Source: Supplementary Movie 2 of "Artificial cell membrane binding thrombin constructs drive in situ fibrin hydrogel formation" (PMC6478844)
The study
The authors chemically modify bovine thrombin, the enzyme that converts soluble fibrinogen to fibrin, by making it strongly cationic and coating it with a polymer surfactant. The construct is designed to attach to the plasma membrane of human bone-marrow-derived mesenchymal stem cells. They test how cells carrying it behave and whether the enzyme still works there.

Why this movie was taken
It tests the activity of the construct on living cells over time. A confluent layer of cells was labelled with the rhodamine-tagged construct (magenta), then given 10 mg/mL fibrinogen, of which 1 wt.% carries Alexa Fluor 488 (green). The green dye marks fibrinogen and any fibrin made from it. Time-lapse confocal fluorescence: upper strip is the z view (labelled Z-axis), lower panel the x-y plane (labelled XY-axis). Imaging began immediately after fibrinogen addition, one image every 30 s for 20 min; the printed clock runs from 0 to 1200 sec. Scale bar 100 µm.

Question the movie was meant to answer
Does the green signal change after fibrinogen is added, and if so when, in what form, and where relative to the magenta label, in the plane and in depth?

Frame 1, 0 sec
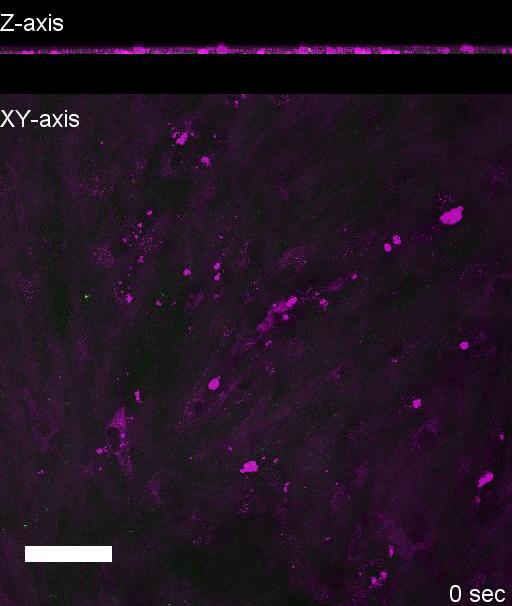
A confluent sheet of human mesenchymal stem cells is carrying thrombin on its surface and has just been given the enzyme's substrate. Thrombin normally acts in solution, clipping the fibrinopeptides from fibrinogen; this exposes binding knobs, so that the resulting fibrin monomers assemble into protofibrils and then bundle into fibres. Here the cationic, surfactant-coated enzyme is meant to sit in the plasma membrane, so the experiment asks whether it still cuts fibrinogen there, and whether fibrin forms at the cells or throughout the medium.

At 0 sec the enzyme is in place but no fibrin is visible. The rhodamine-tagged construct gives a faint haze along elongated, aligned cells, as expected for a thin membrane coat. It is uneven: fine puncta cluster over individual cells, probably endocytosed construct, and one cell shows a dark oval that is likely its unlabelled nucleus. The brightest clumps, roughly 10 to 25 µm across, could be construct aggregates or heavily loaded, rounded or dying cells. In depth, the label is confined to one thin layer. The Alexa 488 signal is near background apart from a few specks, with no fibres; with only 1% of fibrinogen labelled, dispersed soluble protein would be dim, so this is the baseline for assembly.

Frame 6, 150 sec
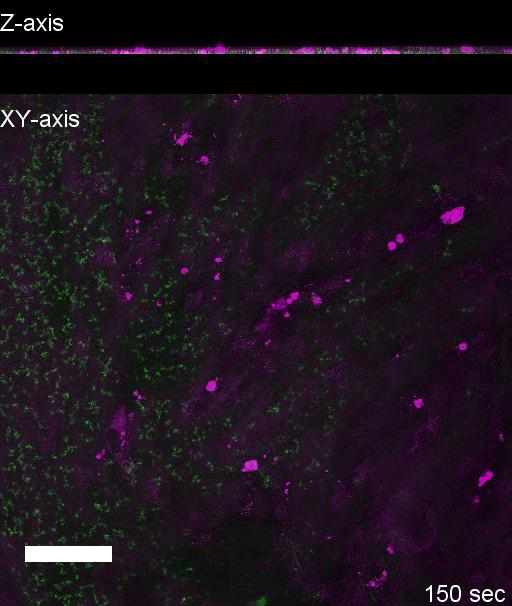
Alexa 488-labelled fibrinogen is now concentrating into discrete deposits, most likely the first fibrin, so the cell-bound thrombin appears active. Faint specks are scattered over the sheet by 30 sec and become more numerous by 60 sec; after that they mainly brighten and enlarge into short, irregular clusters. That order suits nucleation followed by growth: cleaved monomers form protofibrils, which then add material and bundle. No long fibres or connected mesh are visible yet.

The deposits stay within the thin cell layer in depth, with none visible in the medium above, as expected if monomer is produced at the membrane and assembles before diffusing away. In the plane they are patchy, dense on one side and sparse on the other, and they follow neither the brightest construct clumps nor the diffuse haze: on the early-starting side, slightly more forms over the dimmer stripes. Brightness therefore does not report active enzyme; the clumps may hold inactive or inaccessible thrombin, monomer may diffuse a few micrometres before nucleating, and a tilted focal plane could contribute. The haze itself has dimmed by roughly a tenth, through bleaching, uptake or shedding. Fibrinogen simply sticking to the cationic construct remains possible without an inactive-enzyme control.

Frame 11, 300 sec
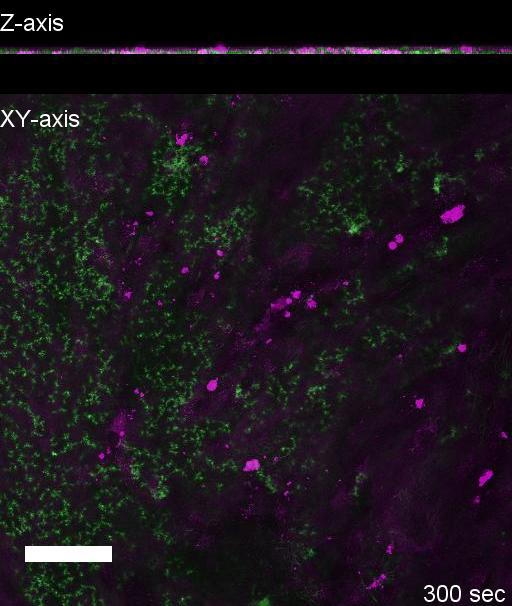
Fibrin assembly has moved from scattered nucleation to local, branching growth, with patches starting at different times. Many of the earlier deposits change only modestly. In contrast, nearly empty areas of the sheet fill in: one patch thickens from about 180 sec, another appears beside a construct clump by about 240 sec, and a compact focus brightens through 300 sec. Within these patches, short clusters join into small networks tens of micrometres across, though no mesh yet spans the sheet.

With fibrinogen abundant, the staggered starts probably reflect where active enzyme raises fibrin monomer past the assembly threshold; existing fibres then capture more monomer. Continued branching growth makes simple sticking to the cationic construct less likely, without excluding it. Elongated gaps persist between patches, and most bright clumps still lack fibrin around them, so label brightness remains a poor guide to activity.

In depth, the Alexa 488 signal strengthens but stays within the cell layer, arguing against substantial clotting in the overlying medium.

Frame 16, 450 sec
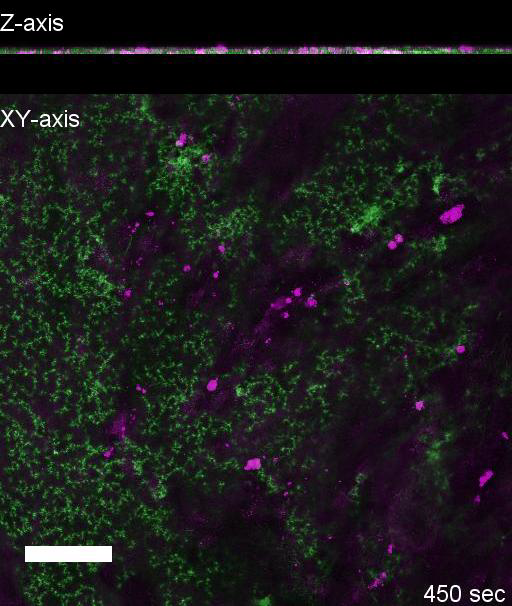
Fibrin assembly is now at its fastest, as existing patches extend and thicken all over the sheet. The early-starting side gains more than in the previous interval, late areas catch up, and a new, diffuse patch emerges from about 360 sec in the sparse part, so local onset is still staggered by minutes. One construct clump near that patch begins to take on Alexa 488 signal. A slow start followed by acceleration suits monomer accumulating past the assembly threshold and then adding to many existing fibres.

The compact focus seen at 300 sec lengthens to about 40 µm, mostly by 390 sec, and becomes a dense deposit. The surrounding fibrin moves toward it: nearly all nearby clusters shift inward, by about 3 µm on average, and fibrin around a second dense patch beside a construct clump also converges. Local assembly therefore cannot be the only source of these deposits; the cells are probably pulling new fibrin inward. Mesenchymal stem cells are known to displace fibrin by several micrometres (PMC2711623), though nothing here reports force.

Elongated fibrin-poor gaps persist, including over the conspicuously labelled central cell, perhaps because much of its construct is internalised. In depth, fibrin thickens upward within the cell layer but does not pass the top of the construct.

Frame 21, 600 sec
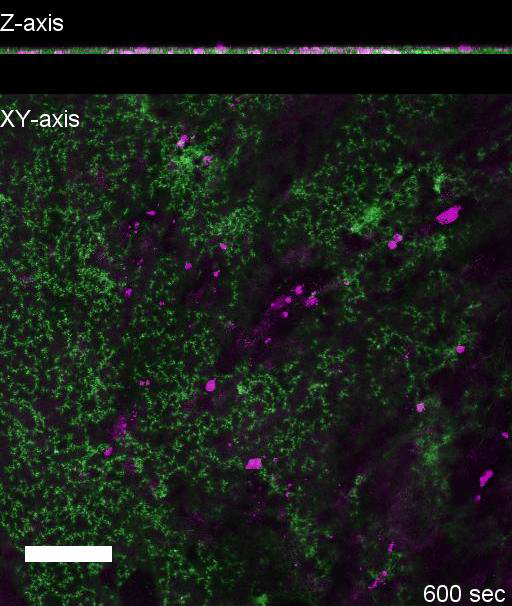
Fibrin assembly continues but is past its fastest phase. Clusters still brighten over the whole sheet, the early-starting side included, and the dim area between that side and the central labelled cell gains short clusters, extending the covered region. The late, diffuse patch also strengthens, and the construct clump next to it gains more Alexa 488 signal. The dense elongated deposit changes little in outline. Accessible enzyme at covered surfaces may be becoming limiting, or fibrin may be retaining thrombin, which it binds reversibly (PMC6695209); fibrinogen shortage seems unlikely.

Individual clusters can be followed by their branching pattern, so they behave as an anchored polymer, but they are not fixed. Most shift by 1 to 2 µm and some by about 4 µm, in different directions in different places. Beside a labelled spindle-shaped cell on the early-starting side, fibrin is drawn toward the cell by about 4 µm, and fibrin around the dense patch beside a construct clump still moves inward. Stage drift would move everything together, so cell traction or cell movement is more likely. Construct clumps and puncta shift by similar distances and may be riding on the same moving surfaces.

The central cell and other elongated tracts remain fibrin-poor. In depth, fibrin thickens slightly further within the cell layer.

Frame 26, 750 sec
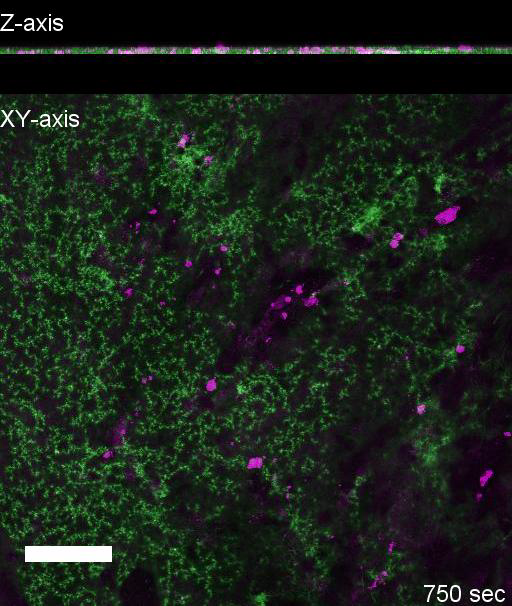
Fibrin keeps assembling across the cell sheet, more slowly than at its fastest. No conspicuous new patch starts; instead existing clusters brighten, thicken and fill the spaces between them. The narrow dim tract bordering the early-starting side gains most, so slow onset does explain some of the earlier gaps. The dense elongated deposit adds little, and the early-starting side gains less than before. That pattern fits enzyme still working under and between fibres, with the most heavily covered places slowing first.

The network also moves with the cells. Fibrin that had been drawn toward the labelled spindle-shaped cell now shifts back by about 6 to 8 µm while a knot of fibrin tightens at that cell's tip, and a band of clusters further into the sheet slides about 4 µm. Elsewhere displacement is only about 1 µm. Release and renewal of cell traction would look like this, although a cell changing shape under the fibrin could also carry it. The paired construct clumps beside the dense deposit turn relative to each other, and the edge of one gains Alexa 488 signal.

The core of the central labelled cell remains fibrin-poor. In depth, the fibrin layer thickens upward slightly, still no higher than the construct.

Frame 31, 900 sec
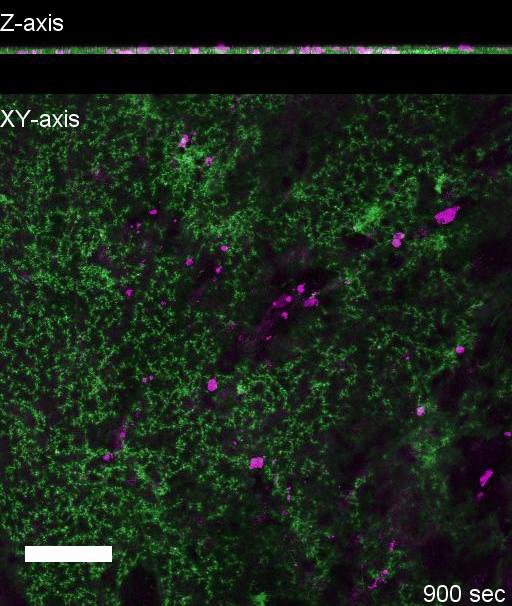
Fibrin assembly goes on slowly: over these 150 s the clusters brighten a little nearly everywhere and the covered area still grows. The gain is small between neighbouring frames but steady, so the enzyme is probably still releasing monomer. Fibrin begins to enter the margins of the central labelled cell, which weakens the idea that its whole surface lacks active enzyme; growth from neighbouring networks is an alternative. No clearing is visible, so fibrinolysis is not yet apparent.

The network continues to deform. The band of clusters nearest the spindle-shaped labelled cell slides another 4 µm or so, the knot at that cell's tip stays taut, and the dense elongated deposit drifts about 1 µm. These differences rule out stage drift as the whole explanation and favour slow cell movement or traction acting on anchored fibres.

The main construct bodies in the central cell keep their spacing of about 17 µm, so they show no fusion. The paired clumps beside the dense deposit are still rotating and now overlap more, most simply as objects carried on a moving surface. The darkest fibrin-free area beside the deposit is a sharp oval about 37 by 24 µm, probably a cell body or nuclear bulge. In depth, fibrin remains within the cell layer and reaches almost as high as the construct.

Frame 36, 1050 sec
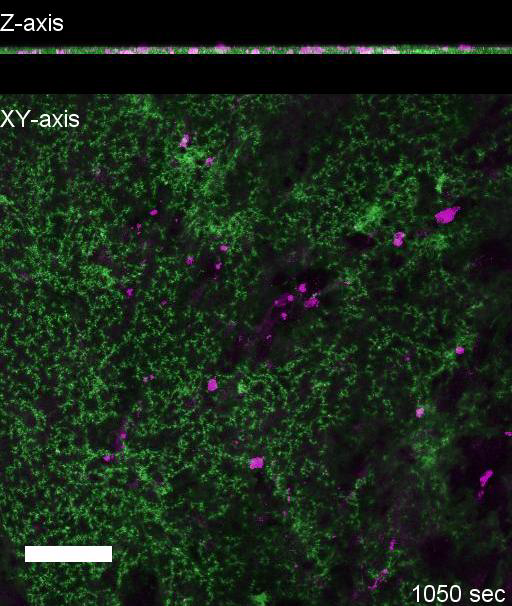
Fibrin is still accumulating, at well under half its fastest rate. Existing networks infill, the sparse side and the margins of the central labelled cell brighten most, and the early-starting side gains little. The slowing is therefore local: areas that began late are still rising, as expected if each patch follows its own time course. Enzyme that is covered by fibrin, or thrombin held by it, could account for the slow phase; the movie cannot tell these apart.

The fibrin continues to be carried by the cells. The band near the spindle-shaped labelled cell slides about 3 µm, the dense elongated deposit about 1 µm, and most other clusters about 1 µm, without any region tearing or clearing. There is still no sign of lysis. Mesenchymal stem cells pull on fibrin they contact (PMC2711623), but with no membrane or actin marker, passive carriage by cell movement remains possible.

The construct bodies in the central cell hold nearly the same arrangement. The paired clumps beside the dense deposit now overlap and look more compact, with Alexa 488 signal persisting at the edge of one. In depth, the fibrin layer is now about as tall as the construct layer and does not extend above it, which fits assembly at or close to the cell surface.

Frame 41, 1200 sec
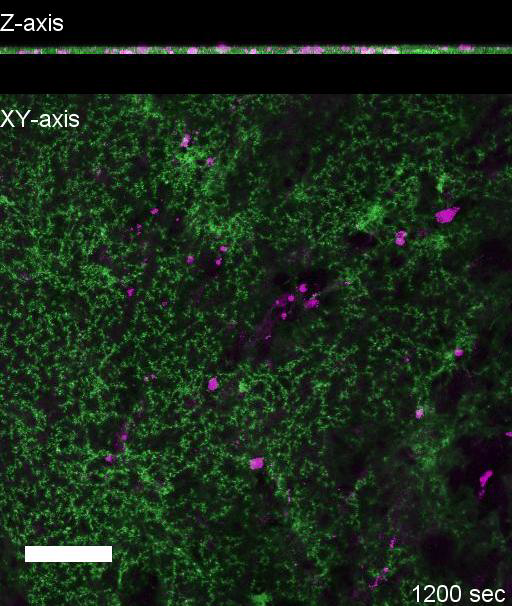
Fibrin is still building up slowly when the movie ends. The last interval adds the least since rapid growth began, mostly in the sparse part of the sheet and around the central labelled cell, whose fibrin-poor area has shrunk to its core. No lysis is visible. The network goes on shifting by about 1 µm in most places and about 2 µm near the spindle-shaped labelled cell; over the second ten minutes some clusters have moved about 10 µm while keeping their branching pattern. The paired clumps beside the dense deposit look two-lobed again, so their compaction was temporary. The main construct bodies in the central cell remain separate.

Over 20 minutes, fibrin nucleated within the first minute, grew fastest between about 300 and 500 sec and then kept accumulating at a falling rate, thickening upward to about the height of the construct but not beyond it. Surface-bound thrombin making monomer that assembles locally would give this. Enzyme shed close to the cells could do the same, and only construct-free or inactive-enzyme controls could settle it. Some fibrin-poor tracts simply filled late; the dark ovals that remain are probably cell bodies excluding fibrin from this plane, though lack of accessible enzyme is still possible.

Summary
Thrombin cuts fibrinogen into monomers that assemble into fibrin. Here the membrane-directed construct appears to make this happen at the surface of stem cells, without visible clotting of the medium. At 0 sec the cells carry a faint, uneven construct coat and almost no Alexa 488 deposits. Specks appear by 30 to 60 sec, as expected for nucleation, then grow into short, branched clusters. By 300 sec these are dense on one side of the sheet and patchy elsewhere. Growth is fastest between about 300 and 500 sec, when patches extend and late areas catch up, probably because monomer passes the assembly threshold at different times and existing fibres capture more.

Assembly then slows but never stops: between a quarter and nearly half of the total rise comes after 600 sec, depending on whether only structured fibrin or all Alexa 488 signal is counted. No lysis is visible. The fibrin is not static, however. Clusters keep their branching pattern but are carried by 1 to 10 µm in different directions, and from 300 to 450 sec fibrin converges on two dense deposits, so the living cells probably pull on it as it forms.

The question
Yes, the fibrinogen signal changes. It goes from isolated specks (0 sec) to scattered clusters within about a minute, patchy networks (300 sec), and a branched, nearly sheet-wide mat that is still brightening at 1200 sec. In the plane, it follows neither the brightest construct clumps nor the local strength of the haze; much of it forms over dimly labelled cells. In depth, it starts low in the band that holds the construct and thickens upward, reaching about the construct's height by the end but not passing it.

The movie answers timing, form and general location clearly. It answers only partly whether membrane-bound enzyme is responsible, because shed enzyme could act nearby, there is no inactive-construct control, and the z view cannot resolve fibrin against the membrane or show unpolymerised fibrinogen above it.

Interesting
First, fibrin moves with the cells almost as soon as it forms. Beside one labelled spindle-shaped cell it is drawn in and then shifts back by 6 to 8 µm, and a nearby band slides about 10 µm in the second ten minutes. Opposing directions exclude simple stage drift. Mesenchymal stem cells are known to displace fibrin by several micrometres (PMC2711623). I am sure of the movement and moderately sure that traction causes it; blebbistatin and an actin marker would test this.

Second, some construct clumps gain Alexa 488 signal while others do not. One clump in the sparse part of the sheet becomes mixed between 300 and 600 sec, whereas the largest stays construct-only. Surface clumps may bind fibrin, and the others may be internalised or inactive. A membrane-impermeant quencher of rhodamine and a thrombin activity probe would test it.

Third, the construct's diffuse haze fades by about a fifth by 300 sec and about a third by the end, while large clumps persist. Bleaching, uptake, shedding or focus change could explain this; fibrinogen-free imaging, varied laser exposure and assays of enzyme in the medium would separate them.

Fourth, dark ovals roughly 20 to 40 µm across resist filling; the clearest, beside the dense elongated deposit, is already outlined by 450 sec. In the same study's three-dimensional gels, cells appear as fibrin-free ovals, so these are probably cell bodies or nuclear bulges. Membrane, nuclear and viability dyes with finer z-stacks would test this.

